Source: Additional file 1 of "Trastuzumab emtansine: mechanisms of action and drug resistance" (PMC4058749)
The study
A review of trastuzumab emtansine (T-DM1), an antibody-drug conjugate. Trastuzumab is an antibody against the receptor HER2; in T-DM1 it carries DM1, a drug that acts on microtubules. The authors discuss how the conjugate acts on tumour cells and what could limit its effect.

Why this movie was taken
It is one of three time-lapse files, each following a different HER2-positive cancer cell line under the two agents. Here the cells are SKBR-3, a human breast cancer line, in culture. Left panel: trastuzumab, 1 μg/mL. Right panel: T-DM1, 1 μg/mL (labelled trastuzumab-DM1). There is no untreated panel. Images are greyscale from a Cell-IQ system; they look like phase contrast, and no fluorescent marker is mentioned. A clock in each panel runs from 45 to 4225 min (about 70 h), with distinct images roughly 44 min apart, judging by the frame count. Whether the clock starts at drug addition is not stated. No scale is given.

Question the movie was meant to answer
How do SKBR-3 cells behave over about three days in trastuzumab compared with T-DM1?

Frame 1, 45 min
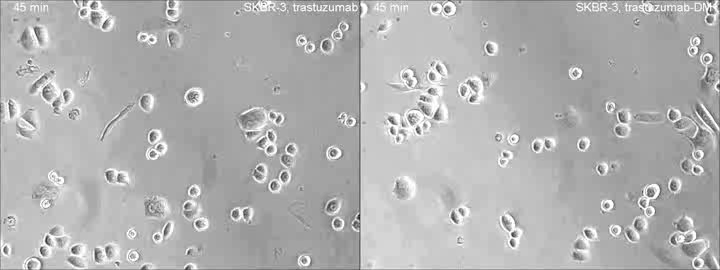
SKBR-3 breast cancer cells carry extra copies of the HER2 gene and crowd their surface with the receptor, which drives growth and survival, largely through HER3 and the PI3K-AKT pathway. Trastuzumab binds HER2's outer domain and dampens that signal. In other work this mostly slows SKBR-3 proliferation, and the antibody's immune-mediated killing needs effector cells (PMC3219209), none of which are mentioned here. T-DM1 keeps the antibody's action and adds a payload: the cell must internalise the HER2-bound conjugate and degrade it in lysosomes before DM1 derivatives can reach tubulin (PMC3219209), disrupt microtubules and block the mitotic spindle. The comparison therefore asks what the payload adds, and its effect should depend on uptake, processing and entry into mitosis.

At 45 min the two cultures look broadly alike: sparse cells, singly or in small clusters, with much free substrate to grow into. Many are compact and refractile, as SKBR-3 often are when weakly spread, so roundness alone cannot identify mitosis or death. A few in each culture have flattened against neighbours, and in the T-DM1 culture some are stretched into spindles, showing firmer adhesion. Granular, ragged bodies in the trastuzumab culture are probably dead or degenerating cells, a background loss that cannot yet be pinned on the drug. Neither culture shows a clear mitotic block.

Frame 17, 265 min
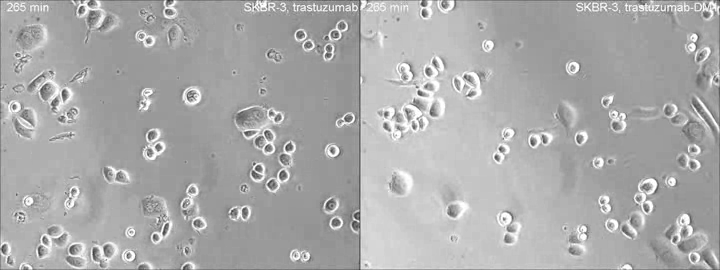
Both cultures still contain cells that round up and divide, so neither agent has imposed a general mitotic stop. Under trastuzumab, a round cell near the lower edge becomes two equal neighbours by 265 min, most simply a completed division. Another loses its flattened outline by about 177 min and is lobed by 265, either late cytokinesis or blebbing before death. At the upper left, two large flat cells lose the border between them from 221 min and by 265 share one broad outline holding two nucleus-like discs. They have probably become one binucleate cell, either by fusing or because the bridge between incompletely separated sisters gave way, though overlap is possible.

Under T-DM1, one cell near the lower right erupts into blebs at 133 min and is a smooth pair by 177, and two others are replaced by compact pairs by 221, all probably daughters. That would fit the lag needed to internalise HER2 and release DM1 from lysosomes. A further cell, in a small cluster near the lower edge, rounds between 133 and 177 min and stays round; arrest is possible, but about 90 min is too short to claim it, and long-rounded cells occur in both cultures. A few cells still spread on the substrate.

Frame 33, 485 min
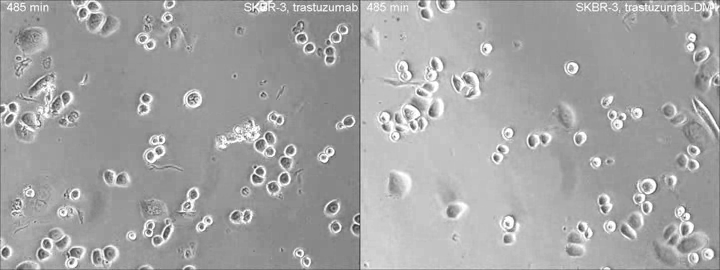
Trastuzumab-treated SKBR-3 cells are still entering and completing division, so HER2 blockade has not stopped cycling on this timescale. An isolated round cell blebs around 353 min and is a pair by 397; a cell near the lower edge follows a similar course, and one member of a triplet splits by 485. Such blebbing probably reflects cortical actomyosin contraction during cytokinesis, so by itself it does not mean death. The lobed cell left uncertain at 265 min becomes a smooth pair by 309, favouring late cytokinesis.

A large flat cell retracts, becomes a sphere by 353 min and holds through 441, then breaks into many bright lobes by 485. Its size suggests a polyploid cell in a difficult mitosis, but death or violent cytokinesis could both look like this.

Under T-DM1, the cell that rounded by 177 min is still a single refractile sphere at 485, over five hours later, while the trastuzumab-treated sphere went from rounding to breaking up in about two. That is the first clear stall, and it fits spindle disruption and a held mitotic checkpoint, though no spindle is visible. Division has not ceased: a cell in the lower-right corner cluster erupts into blebs at 353-397 min and ends as one larger and one smaller round body, probably an unequal division. Most other cells change little.

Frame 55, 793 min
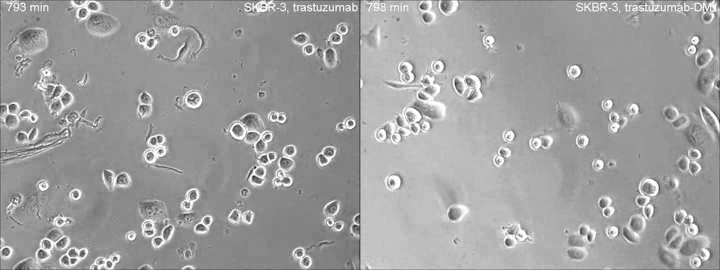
The cultures start to diverge in how rounded cells leave that state: trastuzumab-treated cells complete mitosis, while some T-DM1 cells stall. Under trastuzumab, two adjoining flat cells at the left edge round up by 573 and 617 min, are pairs by 705 and 749, and their daughters are respreading by 793. Spindle assembly, cytokinesis and readhesion therefore still work, with rounding to division taking under three hours. The bright lobes seen at 485 min resolve into a large round cell beside a large flattening one, favouring violent cytokinesis over death.

Under T-DM1, the cell round since 177 min sheds blebs from about 573 but still has a round, undivided body at 793, some ten hours on, probably held by the spindle checkpoint because DM1 blocks microtubule assembly. An isolated flat cell rounds between 617 and 661 min and stays single. Two flattened neighbours in the left cluster become one smooth outline between 617 and 661, perhaps fused or never fully separated. A big cell in the lower-right cluster also stays round, but it widens slightly and its interior stays dim, so it may be a loosely attached interphase cell. The same caution applies to a large round trastuzumab-treated cell, which keeps a branching dark pattern inside: rounding alone does not prove arrest.

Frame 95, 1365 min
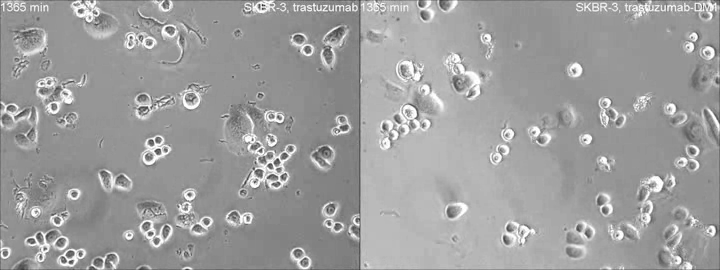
Trastuzumab-treated SKBR-3 cells keep multiplying, while more T-DM1 cells now move from rounding to breakdown. Under trastuzumab, the large round cell beside its flattened partner spreads by 881 min, and by 1057 the two are broad, thin neighbours, so both products of that violent cytokinesis can rebuild adhesions. In the cluster below, cells round, bleb and resolve into more small cells between 969 and 1233 min, gaining several members. A few lobed, ragged cells there at 1365 may be dividing or dying. The large round cell still holds its branching dark interior; several nuclei or a lobed nucleus would explain that more simply than a day-long mitosis.

Under T-DM1, the cell round since 177 min stays a bright body until 1057 and collapses into a ragged one by 1101, so about 15 hours of rounding probably ended in death. The isolated cell that rounded by 661 is ragged and displaced at 925 and gone by 969, probably detached. The big cell in the lower-right cluster contracts sharply into a brighter sphere by 925, probably true mitotic entry, then blebs from 1233 and is ragged at 1365 without dividing. I see no clear division. Instead, neighbours merge: two flat cells by 881 and two round ones by 1057, perhaps sisters whose last bridge failed to sever, though fusion is equally possible. Several flat cells persist, perhaps because they have not entered mitosis or took up less drug.

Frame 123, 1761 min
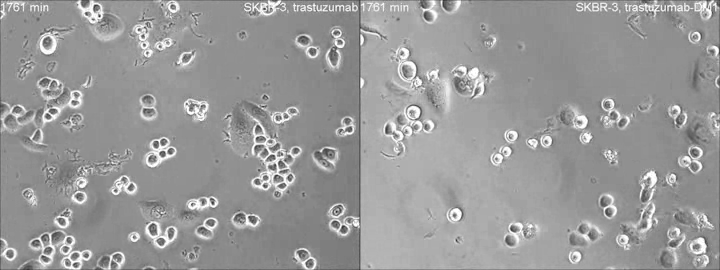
Trastuzumab-treated cells continue to complete division, whereas T-DM1 cells still leave the flat state by rounding and then breaking up, with no clear division. Under trastuzumab, two flat neighbours left of centre round up at 1497 and 1541 min and form a blebbing cluster by 1629, then about four small cells by 1761, suggesting near-synchronous sister mitoses. A cell near the upper right also rounds and becomes a pair. The broad upper-left cell, probably binucleate since its two neighbours merged, contracts at 1453, is a sphere by 1497 and is still undivided over four hours later.

The long-round trastuzumab-treated cell loses its branching dark interior by 1629, gains a brighter rim, and has split into about four bodies by 1761. The simplest reading is a rounded, perhaps multinucleate interphase cell that entered mitosis only late and divided abnormally; death is less likely because the bodies look smooth.

Under T-DM1, the big sphere near the lower right smooths to a bright ring by 1497, erupts into lobes within about 44 min at 1717, and draws back into one ragged body by 1761, so cytokinesis leaves no lasting daughters. Another cell becomes granular debris by 1541, consistent with apoptosis. The isolated teardrop cell and a large flat cell in the lower-right corner round only by 1717, perhaps reaching mitosis late, which would explain the staggered deaths.

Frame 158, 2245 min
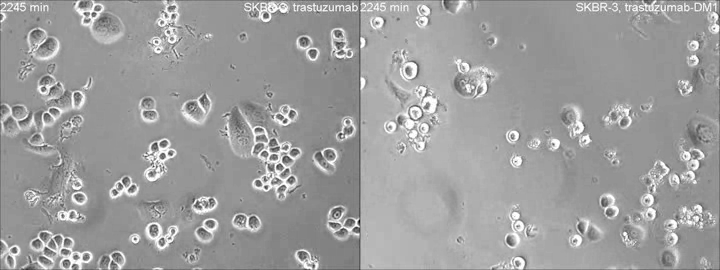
Both cultures now hold cells that stay round for hours, so what separates them is how they leave that state. Under trastuzumab, the probably binucleate upper-left cell, round since 1497 min, erupts by 1849 after about six hours, shows at least three lobes at 1893 and is down to two big cells by 1981 that then flatten. Near the centre, the products of the long-round cell likewise go from three clear cells at 1981 to two spread neighbours by 2069. In both, more than two products form and some rejoin, as in multipolar divisions where one furrow regresses; other work links such divisions to cells made polyploid by failed cytokinesis or fusion (PMC6721694). One elongated cell rounds, turns ragged and is gone by 2025, so some loss continues.

Under T-DM1, the big sphere becomes a mass of vesicles between 1761 and 1805, nearly 15 hours after it contracted, as in apoptosis after a long arrest. The former teardrop cell stays round through 1937, then vanishes by 1981, probably detached. The large corner cell, round since 1717, fragments by 2025, and its vesicles seem to cover a granular flat neighbour by 2245, hiding that cell's fate. In the left cluster, the broad merged cell shrinks to a refractile body by 1849. The large merged cell nearby stays attached and holds bright round inclusions, vacuoles or engulfed debris. Two stretched cells round up late. I see no clear division here.

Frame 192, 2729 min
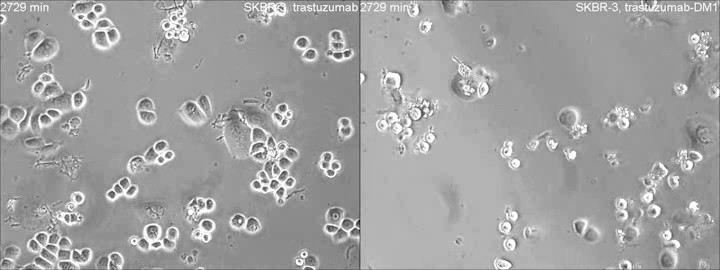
Trastuzumab-treated SKBR-3 cells can still complete even an abnormal mitosis, while T-DM1 cells that round up keep failing to divide. Under trastuzumab, the giant flat cell near the top rounds between 2377 and 2465 min, stays a single sphere at 2553, is lobed by 2597 and forms at least three large cells by 2641 that remain together at 2729. This is probably a multipolar division, as polyploid cells with extra centrosomes can undergo, and the daughters may be aneuploid. A pair at the right also gives way to about four small cells. Loss continues: one blebbing cell left of centre becomes granular.

Under T-DM1, the two sisters born near the lower right at 133-177 min, which stayed attached side by side since, round at about 2333 and 2421 and show no clear division by 2729. They divided once early in the movie, ran about 36 hours to their next mitosis and then stalled, which fits a drug that acts mainly at mitosis. Elsewhere, round cells turn into vesicle masses; in the left cluster the shrunken merged cell is vesicles by 2509, probably by apoptosis. The granular flat cell in the lower-right corner reappears as its covering debris disperses by 2465, so it was hidden, not lost. A flat pair and a few large flat cells persist, consistent with sparing outside mitosis or low uptake.

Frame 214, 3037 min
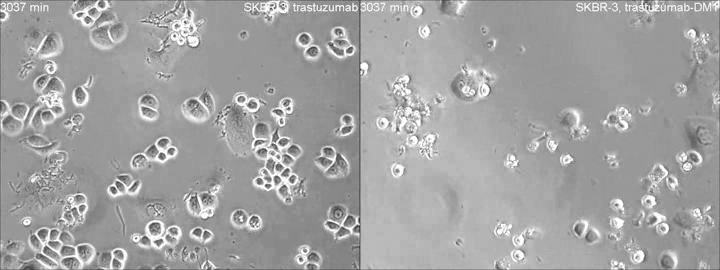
Trastuzumab-treated SKBR-3 cells still run mitosis through to separation and re-adhesion two days in, whereas rounding under T-DM1 keeps ending in breakdown. Under trastuzumab, one of the two giant sisters made by the violent division at 485-573 min rounds between 2817 and 2861, stays single through 2949, erupts into blebs at 2993 and is a pair by 3037. The product of that stormy cytokinesis was therefore viable, and took about 39 hours to reach its own mitosis; its granular sister stays spread. At the right, about four small cells flatten against each other, like daughters rebuilding adhesions. The large products of the probable multipolar division near the top also spread, but only two outlines remain clear; one may be hidden, or two may have merged through failed cytokinesis. A cell in the left cluster rounds by 2905 and is brightly lobed by 3037, either dividing or dying. The fibrous mass at the left shifts and regroups, so it is probably drifting debris.

Under T-DM1, one of two neighbouring round cells near the middle disappears by 2861 and the other is ragged by 3037; the left cluster fragments further. The flat pair persists, consistent with sparing outside mitosis.

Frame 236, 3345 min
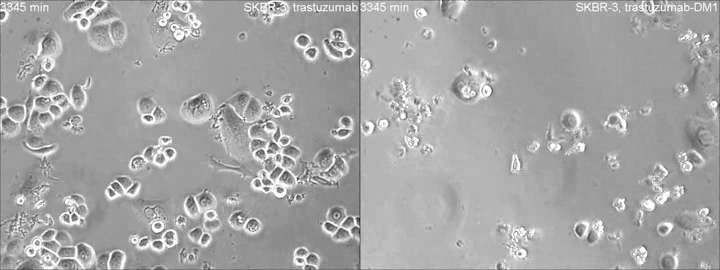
Trastuzumab-treated SKBR-3 cells finish mitosis and rebuild adhesions, while those under T-DM1 continue to disintegrate. Under trastuzumab, the new pair beside the giant granular cell stays rounded for a few hours, then both daughters spread broadly by 3345 min. Left of centre, one member of a flat pair rounds by 3081, and three cells lie there at the end, probably through its division. The lobed cell in the left cluster gives way to several small adherent cells, favouring division over death. The large neighbouring pair, left by the abnormal division of the long-round cell, loses its border at 3125 and shows one broad granular outline through 3345. It may be a single multinucleate cell again, through fusion or a bridge that never closed.

Under T-DM1, a round cell near the lower right breaks into vesicles between 3169 and 3213, consistent with apoptosis. It is probably one of the sisters that rounded at 2333-2421, so its arrest lasted over 13 hours. The other is probably the fragmenting body that comes to lie against the flat pair, which itself persists. The left cluster loses most of its refractile cells. Another round cell near the lower right becomes angular by 3213 without dividing, possibly slipping out of mitosis, though simple re-adhesion is equally possible.

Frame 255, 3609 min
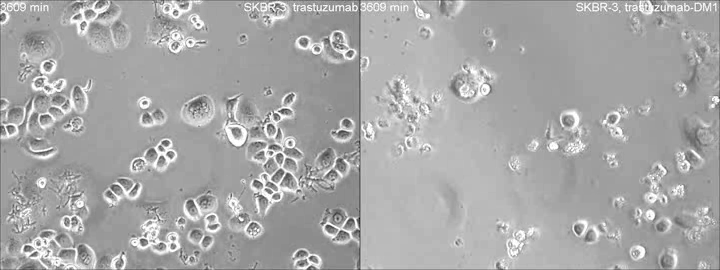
Trastuzumab-treated SKBR-3 cells still remodel their adhesions actively, while the T-DM1 culture shows no clear division and stays sparse. Under trastuzumab, the giant granular cell itself, the second sister from the violent division at 485-573 min, stays spread beside the central cluster through 3521 min, lifts its margins by 3565, and is a bright teardrop with a tail by 3609. Such fast retraction implies adhesion release and cortical contraction, probably on entering mitosis some 50 hours after its birth, though detachment before death could look the same. At the upper left, a large cell flattens into a thin disc. The round cell at the foot of the central cluster is lost from view as a spiky, adherent cell appears there, probably by respreading. Loss continues: one body near the lower edge becomes granular.

Under T-DM1, the large cell near the middle, flat for most of the movie, turns more refractile by 3609, suggesting looser adhesion or late mitotic entry. The cell that turned angular at 3213 has flattened further by 3521 around a nucleus-like disc, which strengthens the case that it slipped out of mitosis or simply re-adhered alive. A ragged body near the lower edge becomes a smooth sphere by 3521, so surface blebbing here can reverse and does not prove death. The flat pair persists but looks rounder.

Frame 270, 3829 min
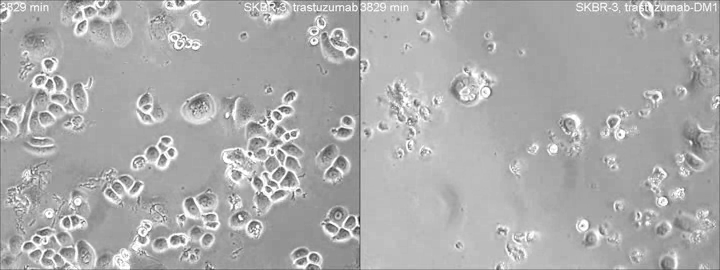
Trastuzumab-treated SKBR-3 cells still enter and leave mitosis, now with another violent division in the same lineage. The retracted giant cell is a sphere at 3653 and 3697 min, erupts into blebs by 3741, resolves into several large lobes by 3785, and these spread unevenly by 3829. That favours mitotic entry over death, the doubt left at 3609. More than two lobes suggests multipolar cytokinesis, probably in a polyploid cell, though some lobes may be fragments. Like its parent at 485 min and its sister at 2993, it goes through a burst of blebbing, so violent cytokinesis looks normal for these large cells. Nearby, a small round cell appears to split by 3653 and its products settle against the adjoining pair. Near the top, a blebbing cluster becomes a row of small round cells, probably from near-synchronous divisions.

Under T-DM1, one member of the long-spared flat pair becomes a compact, refractile sphere by 3741 and stays undivided at 3829, while its partner stays flat. Late mitotic entry is the likeliest reading, which would make this pair slow to cycle rather than resistant; shrinkage before death is possible. The smooth sphere near the lower edge turns ragged by about 3697, so its recovery was brief. The large round cell near the middle holds until 3785, then is irregular with surface blebs at 3829, too early to tell from reversible blebbing.

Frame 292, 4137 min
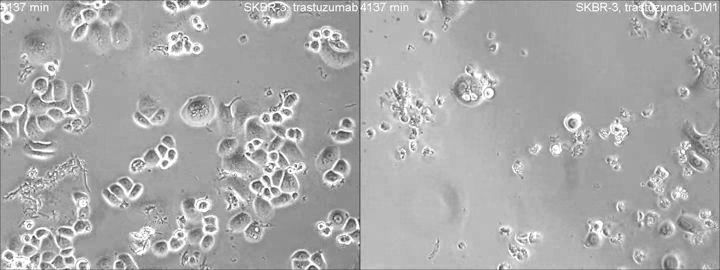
Trastuzumab-treated SKBR-3 cells still complete mitosis nearly three days in, and the products of the violent division can rebuild adhesions. At least three survive: two spread by 3917 min, and a smaller round one stays refractile until about 4049, then flattens by 4137. That strengthens the case for multipolar cytokinesis, since mere fragments would be unlikely to re-adhere, though nuclear content is unknown. In the central cluster, a small cell seen rounded at 3961 min is a pair by 4005, and two more round up by 4049 and are lobed by 4137, probably dividing. A cell near the lower right rounds, blebs and gives way to two bright bodies, probably daughters.

Under T-DM1, the rounded member of the flat pair holds as a single sphere from 3741 through 4093 min, about six hours, and is ragged by 4137, so late mitotic entry again ends without division. Right of the middle, a teardrop cell rounds by 3873 and stays refractile through 4049, while the small round cell touching it becomes a vesicle mass by 4005, consistent with apoptosis; the teardrop cell itself roughens by 4137. The large cell near the middle smooths by 3917, roughens at 4005 and is again a sphere by 4137, so its blebbing is reversible and neither death nor slippage is established. I see no clear division.

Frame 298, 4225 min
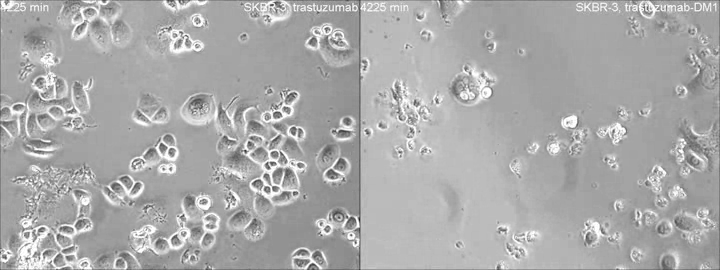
Trastuzumab-treated SKBR-3 cells are still dividing as the movie ends at about 70 h, while the T-DM1 culture has become a sparse field of fragments and a few survivors. Under trastuzumab, a small round cell at the foot of the cluster left of centre blebs at 4181 min and is two equal, refractile bodies by 4225, most simply a completed cytokinesis. The cells beside the large merged granular cell, daughters of the giant cell that divided at 2993-3037, stretch into tapered shapes, so they still remodel adhesions. Bright lobed bodies appear in the left clusters, either dividing or dying. The fibrous mass rearranges and its thread swings against a nearby cluster, supporting drifting debris.

Under T-DM1, the large sphere near the middle shrinks by 4181 and is small, angular and intensely refractile by 4225. This fits death after rounding, though its earlier recoveries forbid certainty. The ragged member of the former flat pair breaks up over its still-flat partner. Survivors are a few flat cells toward the right and the large merged cell at the upper left, still attached with bright inclusions, perhaps a cell that left mitosis without dividing or fused earlier. Overall, the contrast fits DM1 blocking mitosis, but without tubulin or death markers that remains inference.

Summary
SKBR-3 cells depend on abundant HER2 for growth signals. Trastuzumab blocks that receptor. T-DM1 is also internalised and degraded in lysosomes to release DM1 derivatives that block microtubule assembly (PMC3219209). At 45 min both cultures were sparse and similar, and by 265 min both held probable dividing cells.

Trastuzumab-treated cells kept rounding, dividing and respreading: flat cells that rounded at 573-617 min were pairs by 705-749. The covered area, including debris, grew from about a quarter of the field to over half, and division continued to 4225, alongside some loss.

Under T-DM1, one cell rounded by 177 min, stayed undivided and collapsed by 1101; another contracted by 925 and became vesicles by 1805. I saw no clear division after the first several hours. Two sisters born at 133-177 min ran about 36 hours to their next rounding, at 2333-2421, and then stalled. Covered area stayed near 23%, increasingly as fragments. This fits spindle failure followed by apoptosis, although neither was labelled. Staggered rounding probably reflects when each cell reached mitosis, with uptake and processing as other possible causes.

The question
The movie answers clearly for outcome and partly for mechanism. In these fields, trastuzumab-treated SKBR-3 cells survive, divide and form larger adherent islands, whereas T-DM1-treated cells mostly stop dividing, round up and disintegrate. In other work, T-DM1 left 13-43% of cells surviving at 72 h in trastuzumab- and lapatinib-sensitive lines, the group that included SKBR-3 (PMC3219209). The cultures match at 45 min, differ in mitotic exit by 485-793, and contrast strongly at 2729, 3609 and 4225 min. The companion JIMT-1 movie shows a similar contrast at 4181 min.

Round phases of about 6 to 15 hours before breakdown, against mostly under three hours before division with trastuzumab, support mitotic arrest. Spindles, DNA and death markers are not visible, and a few large trastuzumab-treated cells also stayed round for long, one for about six hours before dividing. Without an untreated panel, the movie cannot show whether trastuzumab slowed growth. One field per treatment and an uncertain time of drug addition limit estimates of rate and lag.

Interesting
Large trastuzumab-treated cells merged and then divided abnormally. A pair became one cell with two nucleus-like discs by 265 min, rounded at 1497, split into at least three lobes at 1893 and settled as two. A giant cell that divided violently at 485 left two viable sisters, which divided again at 2993 and 3741. This could be cytokinesis failure or fusion feeding multipolar mitosis, a route seen in other cancer cells (PMC6721694), and could generate aneuploid variants. I am fairly confident in the multiple products, less so in ploidy or any drug effect. Test: image histone and centrosome reporters with and without trastuzumab.

The large mid-field T-DM1 cell alternated between ragged and smooth from 3829 to 4137 min before shrinking at 4225. Blebbing may therefore be reversible cortical contraction rather than committed death. Confidence in reversal is fairly high, in its cause low. Test: combine cyclin B1, caspase and membrane-integrity reporters.

Some T-DM1 cells outlasted the rest. Neighbours merged at 661, 881 and 1057 min, and the 881 product persisted to 4225 with bright inclusions; giant multinucleated cells are reported in T-DM1-treated xenografts (PMC3219209). One rounded cell turned angular at 3213 and re-flattened by 3521, possibly by mitotic slippage, a known alternative to death in arrested cells (PMC4868679). A flat pair was spared until one member rounded at 3741 and broke up by 4181. Survivors may be slow to cycle, slipped, low in HER2 or poor processors of the conjugate. Confidence is low. Test: track FUCCI, HER2 and labelled T-DM1 in lysosomes, then wash out drug and follow regrowth.

